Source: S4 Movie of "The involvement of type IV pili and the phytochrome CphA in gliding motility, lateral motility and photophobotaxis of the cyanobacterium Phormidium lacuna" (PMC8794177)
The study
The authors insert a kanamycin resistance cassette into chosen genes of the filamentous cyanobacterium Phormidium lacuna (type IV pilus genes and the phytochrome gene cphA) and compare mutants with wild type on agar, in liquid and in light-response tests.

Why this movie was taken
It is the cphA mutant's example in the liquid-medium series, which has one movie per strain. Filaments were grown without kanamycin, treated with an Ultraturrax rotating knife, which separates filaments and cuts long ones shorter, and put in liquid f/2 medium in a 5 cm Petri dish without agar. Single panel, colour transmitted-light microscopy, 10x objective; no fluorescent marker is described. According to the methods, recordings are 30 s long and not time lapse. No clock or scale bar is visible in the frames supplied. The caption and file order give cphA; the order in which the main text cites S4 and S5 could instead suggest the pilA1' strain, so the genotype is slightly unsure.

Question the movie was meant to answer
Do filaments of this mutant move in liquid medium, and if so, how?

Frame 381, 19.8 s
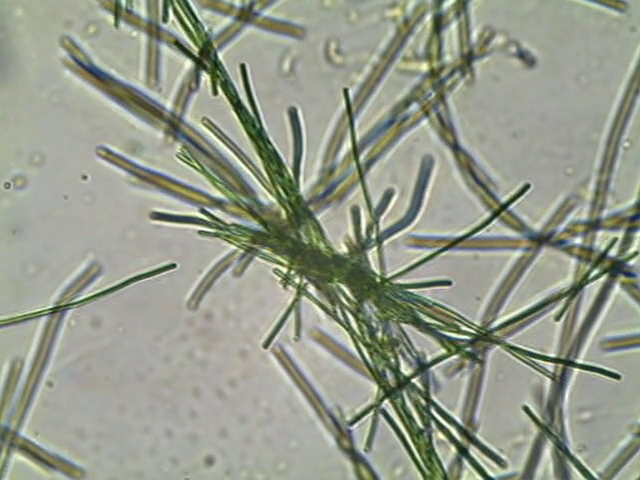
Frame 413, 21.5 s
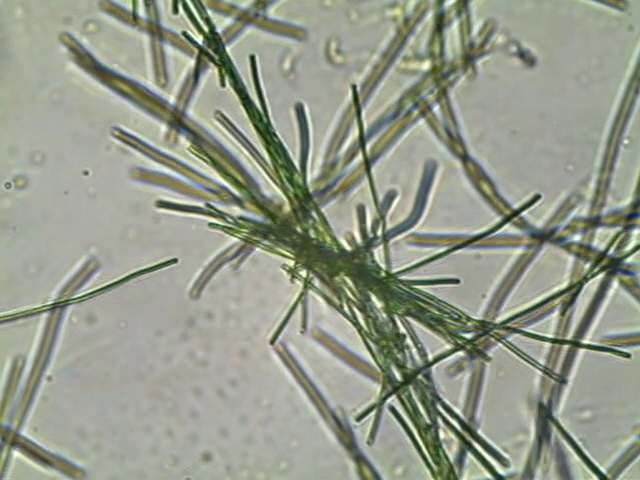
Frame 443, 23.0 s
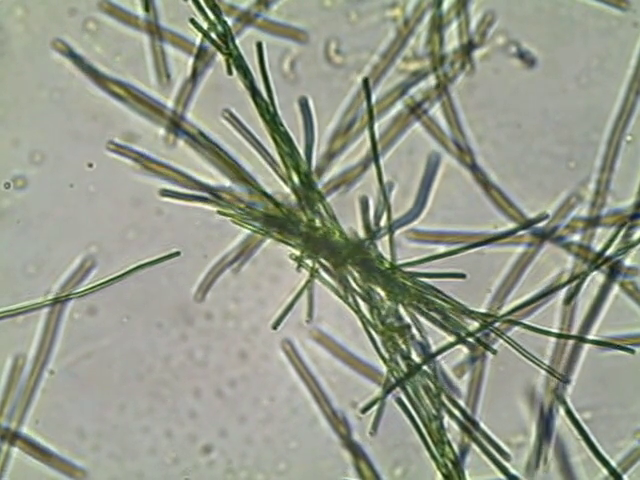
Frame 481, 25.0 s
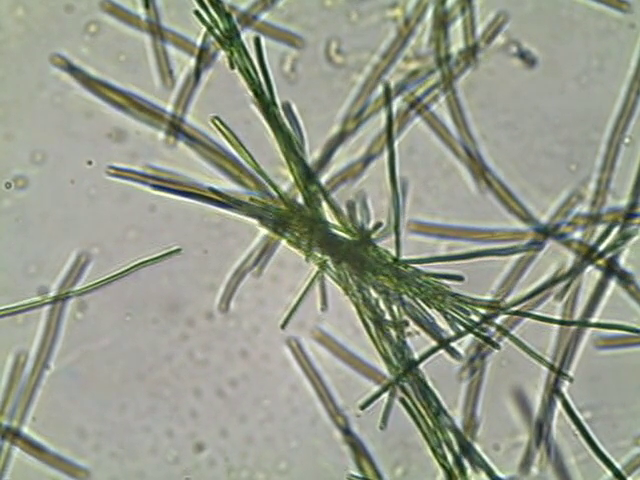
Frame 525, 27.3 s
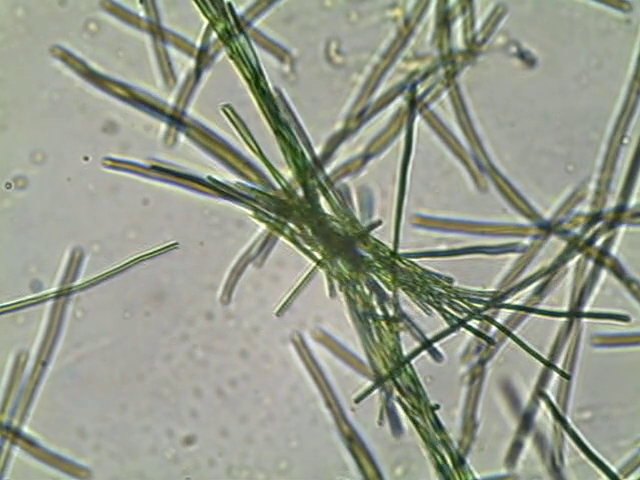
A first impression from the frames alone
Several parts of the bundle rearrange at about the time the drift brakes, as if one contact yielded or caught. Seen: near 22.5 s two blurred trailing filaments reverse together. Between 23.1 and 24.0 s the trailing fan folds into a tighter strand, an in-focus strand becomes distinct, and the curved filament on the opposite side of the core begins to retreat. The drift then slows to less than half. The notes treat these as separate events. Inference: a load-bearing contact may have released or snagged and redistributed force across the bundle, like an avalanche in an entangled network. The suspended particle and lone filament slow too, so a change in flow is a serious alternative.

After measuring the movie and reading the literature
Filament fan folds just before drift pauses
In a drifting bundle of cyanobacterial filaments three ends swing back and two strands fold together about a second before the bundle's sideways drift pauses, but all six objects followed outside the bundle pause with it, so one contact slipping inside the bundle is a poor explanation, and the real cause was not tested.

What was not tested comes first: no tracer, dead-cell or immotile control exists for this drifting bundle, and none of the other movies seen has one. Causes below are inferences from one event.

The rearrangement is there. Between 22.2 and 22.6 s 3 of 13 tracked tips make their strongest turn, in unlike directions. A trailing pair closes from about 16 to 3 degrees by 24.0 s and stays closed (stills). A curved filament on the far side pulls back from about 23.1 s. The bundle's y drift then falls from about 4.5 to 1.4 px/s, and its x drift stops. Stage movement and repeated frames do not explain this.

The reader inferred that a contact inside the bundle yielded or caught. The test is what outside objects do. All 6 of 6 that I followed, five specks and a lone filament, lose their y speed in the same window and move on again after about 25.5 s. The drift also returns while the fan is still folded. So the pause is shared with the surroundings, which an internal snag does not predict. This is limited: the particle sits near a trailing tip, the sample was picked by eye, and moving filaments could drag nearby liquid.

The order of events is not clean. In y most outside objects slow at 23.3-23.9 s and the core average at 24.4 s, but one core patch slows at 23.3 s. In x the core stops before the particle and the lone filament. Two specks change x velocity near the time of the tip turns, in opposite directions, so a flow change behind the folding stays possible. The three tips turn within 0.4 s of one another, so full independence is not shown either.

The simplest account is that a few ends bent sideways, as the paper describes for this species in liquid, and the drift of the medium then paused. Uneven motion in the bundle is high for this movie (98-99th percentile), but the reversing share is ordinary over the window, with an equal spike near 12 s. The medium may be plain liquid or slime-held liquid; the needle test in the paper allows the second.

Wild-type, chwA and pilM movies have few reversals and almost no drift (0 of 3). The paper gives no measurement of this event, and Fig 3D shows another field. It is a real but ordinary event, and the avalanche reading lacks support. Beads, and immotile filaments in the same drift, would settle the rest.

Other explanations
Flow change causes both turns and braking (about 15%). For: two of the specks change x velocity at 21.9 s (small, 0.7 to -1.8) and 22.45 s (bright, 0.1 to 2.8), close to the tip turns; a reversal spike also lies near an earlier lull in y drift at about 12 s. Against: those two changes are opposite in direction; in y 4 of 6 outside objects speed up, not slow, into 22.4-23.2 s (bright speck and lone filament slow slightly).
Slime network pulled by the filaments, carrying the specks (about 13%). For: the needle test; particle-core x correlation 0.88, gain 0.53; core stops first in x. Against: y gain about 0.94-1.0; specks part from each other in x, as in shear; y correlation only 0.54 and 0.37.
Contact release or snag braking the whole bundle (about 7%). For: 3 tips turn first and the fan closes quickly and stays closed. Against: 6 of 6 outside objects pause too; 10 of 13 tips have their strongest turn at other times; drift resumes with the fan closed. A small local contact within the fan alone is untested.
Stage movement or edit: excluded. Whole-field focus change: unlikely, judged by eye, because background blur is unchanged while single strands sharpen.

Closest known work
Nearest opened: PMC8794177, the source: same movie, lateral movement in liquid and matrix coupling. Left as new: only the timing of one fold and one drift pause shared by specks, which is modest.
PMC4284469 (opened, passages): Phormidium sp. KS bundles keep rearranging as filaments move back and forth; on agar, gliding, no drift.
PMC4561352 (opened, passages): Oscillatoria re-aggregate in a dish within minutes; no single rearrangement.
PMC13383048 (opened, passages): same species; matrix in aggregation; no bundle mechanics in what I read.
Not opened, titles and openings only: PMC12286601, PMC11178357, PMC11499643 (reversals, buckling, entangled aggregates of gliding filaments); PMC10523214 (worm blobs, an analogy).
Five searches returned no paper whose title or opening describes contact-release avalanches in cyanobacterial bundles; that is a limited search.

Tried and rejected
Automatic linking gave 256 speck tracks, mostly filament edges and static dirt, and was discarded; four specks were then picked by eye and tracked, so the six outside objects are a chosen sample.
A static speck used as control stayed nearly still in y until about 26 s, then its track drifted, so later values for it are unusable.
Tracks of the third trailing tip and curved filament are off the tip by frame 491; the lone filament's track jumps near 11 s. Late knots of such tips (24.7 s onward) are unreliable. A fourteenth tip was lost at once.
A roll of the bundle was considered; tip directions do not split cleanly by focus side.
Lag between particle and core was 0-2 frames, too short to order cause and effect; onset order also differs between x, y and 2D fits.

